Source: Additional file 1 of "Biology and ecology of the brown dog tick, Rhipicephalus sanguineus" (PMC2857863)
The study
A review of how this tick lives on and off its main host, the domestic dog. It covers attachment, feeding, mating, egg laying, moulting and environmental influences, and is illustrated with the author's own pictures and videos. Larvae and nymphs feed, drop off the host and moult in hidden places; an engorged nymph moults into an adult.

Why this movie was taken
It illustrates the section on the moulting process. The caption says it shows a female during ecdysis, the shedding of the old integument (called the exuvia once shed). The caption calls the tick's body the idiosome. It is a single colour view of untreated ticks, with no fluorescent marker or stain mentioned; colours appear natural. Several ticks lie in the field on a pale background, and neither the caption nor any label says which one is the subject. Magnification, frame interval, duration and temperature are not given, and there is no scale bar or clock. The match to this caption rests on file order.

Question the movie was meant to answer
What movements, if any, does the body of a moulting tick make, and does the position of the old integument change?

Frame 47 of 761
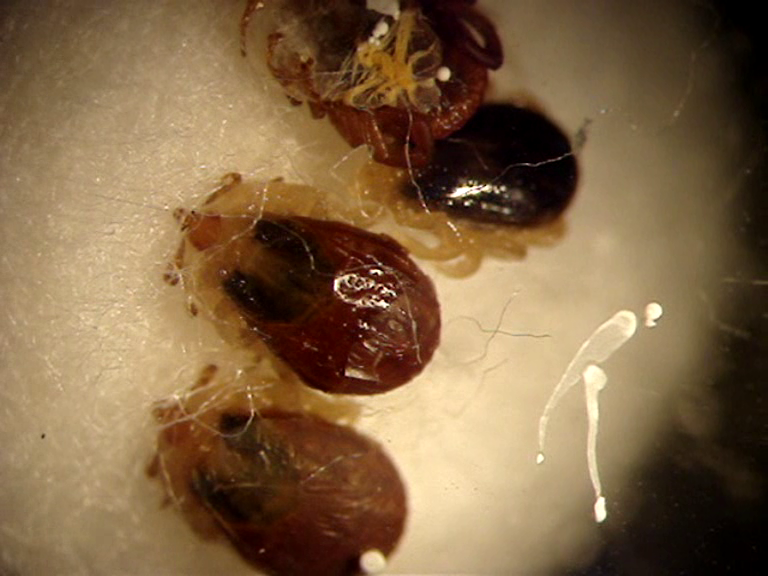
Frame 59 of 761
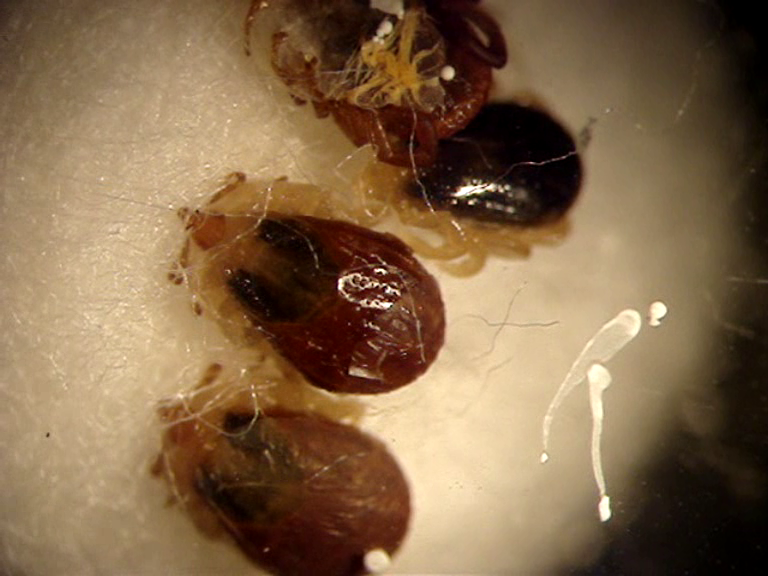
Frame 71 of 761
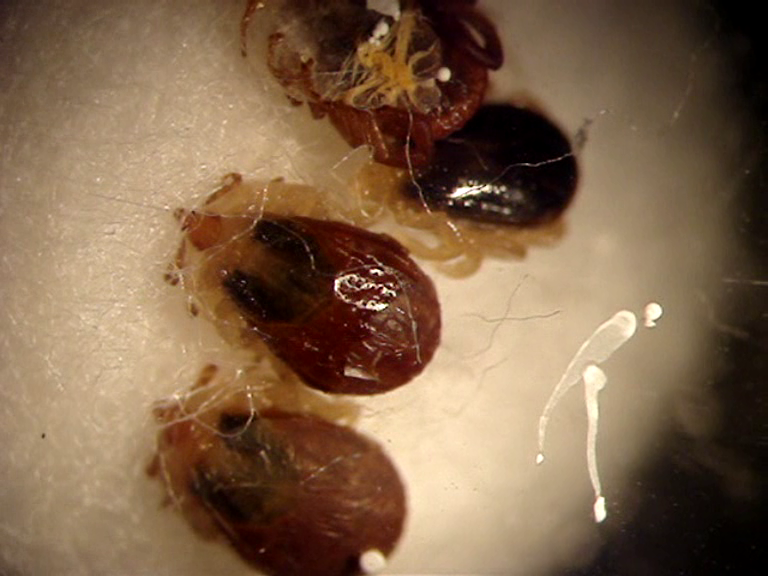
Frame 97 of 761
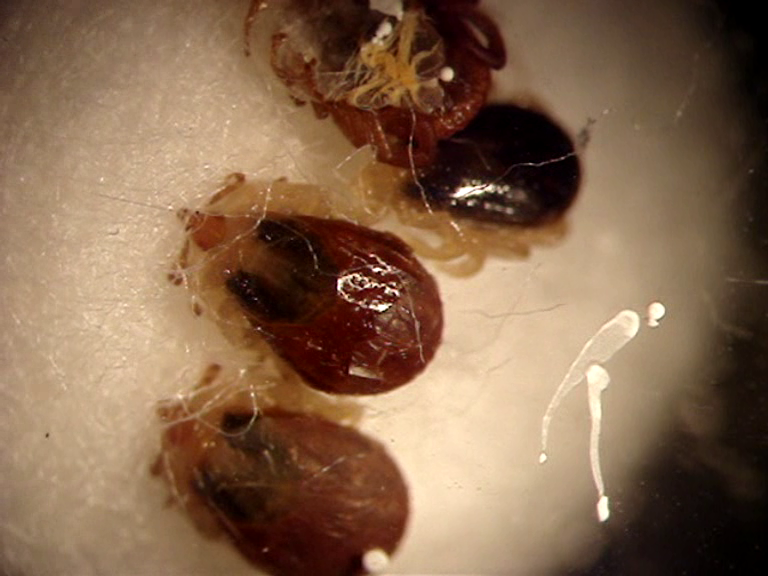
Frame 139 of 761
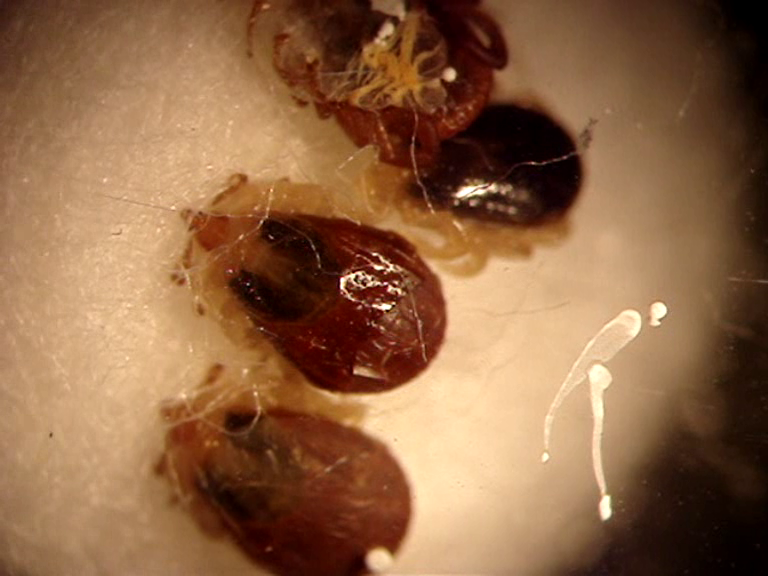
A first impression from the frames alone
The probable pharate adult makes four similar body strokes with long, uneven rests. Strokes occur near frames 49, 275, 545 and 733, at intervals of roughly 226, 270 and 188 frames. Each repeats one order: the flank facing the dark neighbour draws in, the glare switches, the hind corner pushes out, then the flanks refill. The background describes no such rhythm. Arthropods commonly moult with haemolymph pressure pulses, so an ecdysial motor rhythm is a reasonable inference. A rival is ventilation: discontinuous gas exchange is known in some ixodid ticks. Real time is unknown, so the rate cannot be compared with either.

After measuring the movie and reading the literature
Moulting tick squeezes in repeated travelling body waves
One moulting brown dog tick changes shape four times in the clip, and in the three strokes recorded in full a bulge appears at the rear and then on one side, which fits the peristaltic waves the author already described for this video.

What cannot be tested comes first: no dead tick, empty shell, pressure or gas record was filmed, and the frame rate is unknown. The cause of the movement is therefore inferred. The movement itself is seen, in one animal.

A female tick apparently lies inside its old nymphal skin and changes shape four times. The author of the paper had already said what this is.

The camera drifts enough to imitate body movement. I removed the drift in two ways that agree, and dropping any landmark moves the event times by at most 4 frames. The rim still moves by 2-4 pixels against noise near 0.1. A blind detector finds four strokes at the rear, at frames 43, 277, 545 and 731. The reflected light, tested the same way, shows three of the four; the first appears only when sought in its window. The fourth stroke is cut by the end of the file.

In three of three complete strokes the rear bulges first and the far flank 32-42 frames later, while the near flank is fullest 66-108 frames after the rear. The far-flank response beats every circular shift of the trace and the near-flank refilling beats most. The rear bulge taken alone does not reach significance (p = 0.07), nor does rim 75 degrees (p = 0.10). The delay round the rim is absent in the dark and lower ticks, which argues against camera error, although about 0.6 pixel of error remains in the dark tick.

Two details of the first account change. The 'hind corner' is about the posterior pole. The 'rests' are slow shrinkage of the near flank. The two sister movies show no comparable repeat, but they are not fair controls.

Ecdysial peristalsis explains this best. The paper says abdominal peristaltic waves move the old skin, citing this movie, and its caption points out contractions driven by regular peristaltic waves. Ventilation cycles in ticks last minutes to hours, too slow if the clip is near normal speed, which is itself inferred. Gut movement is not excluded. Net slippage of the skin is about a pixel or less in this clip, so that the waves shed the skin is not shown here; the paper's text and caption even disagree on the direction.

Figure 7, the only moulting figure, is a still. What remains unreported in the passages read is the uneven timing and the one-sided order, from one animal and three strokes: details added to a described behaviour.

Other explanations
1. Camera drift, zoom or focus: about 4%. For: drift is large; residuals of about 0.6 px remain. Against: ordered lags in the central tick and not in two control rims; stable when any landmark is dropped.

2. Ventilation: about 5%. For: ixodid ticks show discontinuous gas exchange. Against: bursts about every 13 min in Ixodes nymphs and 121 min in adult Dermacentor. At an assumed 25-30 frames per second one cycle would be about 8-9 s. That rate is only inferred, from blurred, ordinary-looking leg motion in sister movie S2.

3. Gut, rectal-sac or Malpighian tubule movement deforming the body wall: about 8%. For: defecation occurs at this stage. Against: no spherule is seen leaving in the 24 crops around the strokes, and both flanks and the rear change. Not excluded.

4. Neighbours pushing: about 3%. Against: the dark tick drifts without four events; the lower tick correlates only -0.10 to 0.21 with the rear rim. Contact is not directly measured.

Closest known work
PMC2857863 (opened): the nearest, with the same movie and the same peristaltic explanation. What is left is the timing of four strokes, their unevenness, and the one-sided order in three complete strokes.

PMC10490126 (opened at keyword passages): ecdysis neuropeptides in Amblyomma americanum, described as regulating ecdysis behaviour and muscle activity; no filmed body waves in those passages.

PMC13293453 (opened at keyword passages): discontinuous ventilation in Ixodes scapularis nymphs, about 13 min; gas exchange, not body shape.

PMC8331185 (search abstract only, not opened): multiphasic muscle activity in Drosophila pupal behaviour.

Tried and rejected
Raw patch tracking: camera drift dominates. Affine fit alone: its linear terms correlate with the rim traces, so a similarity fit was added. Rim at -45 deg: edge lock on an inner feature. Rim at 0 deg: lag unreliable, r = 0.18-0.51 in the two halves. Near-flank maximum at 139: window-edge error, corrected to about 171. First S3 tracking failed in its early part. Lower tick as a second example: it changes by 1.5-3 px on another schedule but shows no clear lag round its rim, is blurred and is cropped. No rate in seconds is claimed as measured.

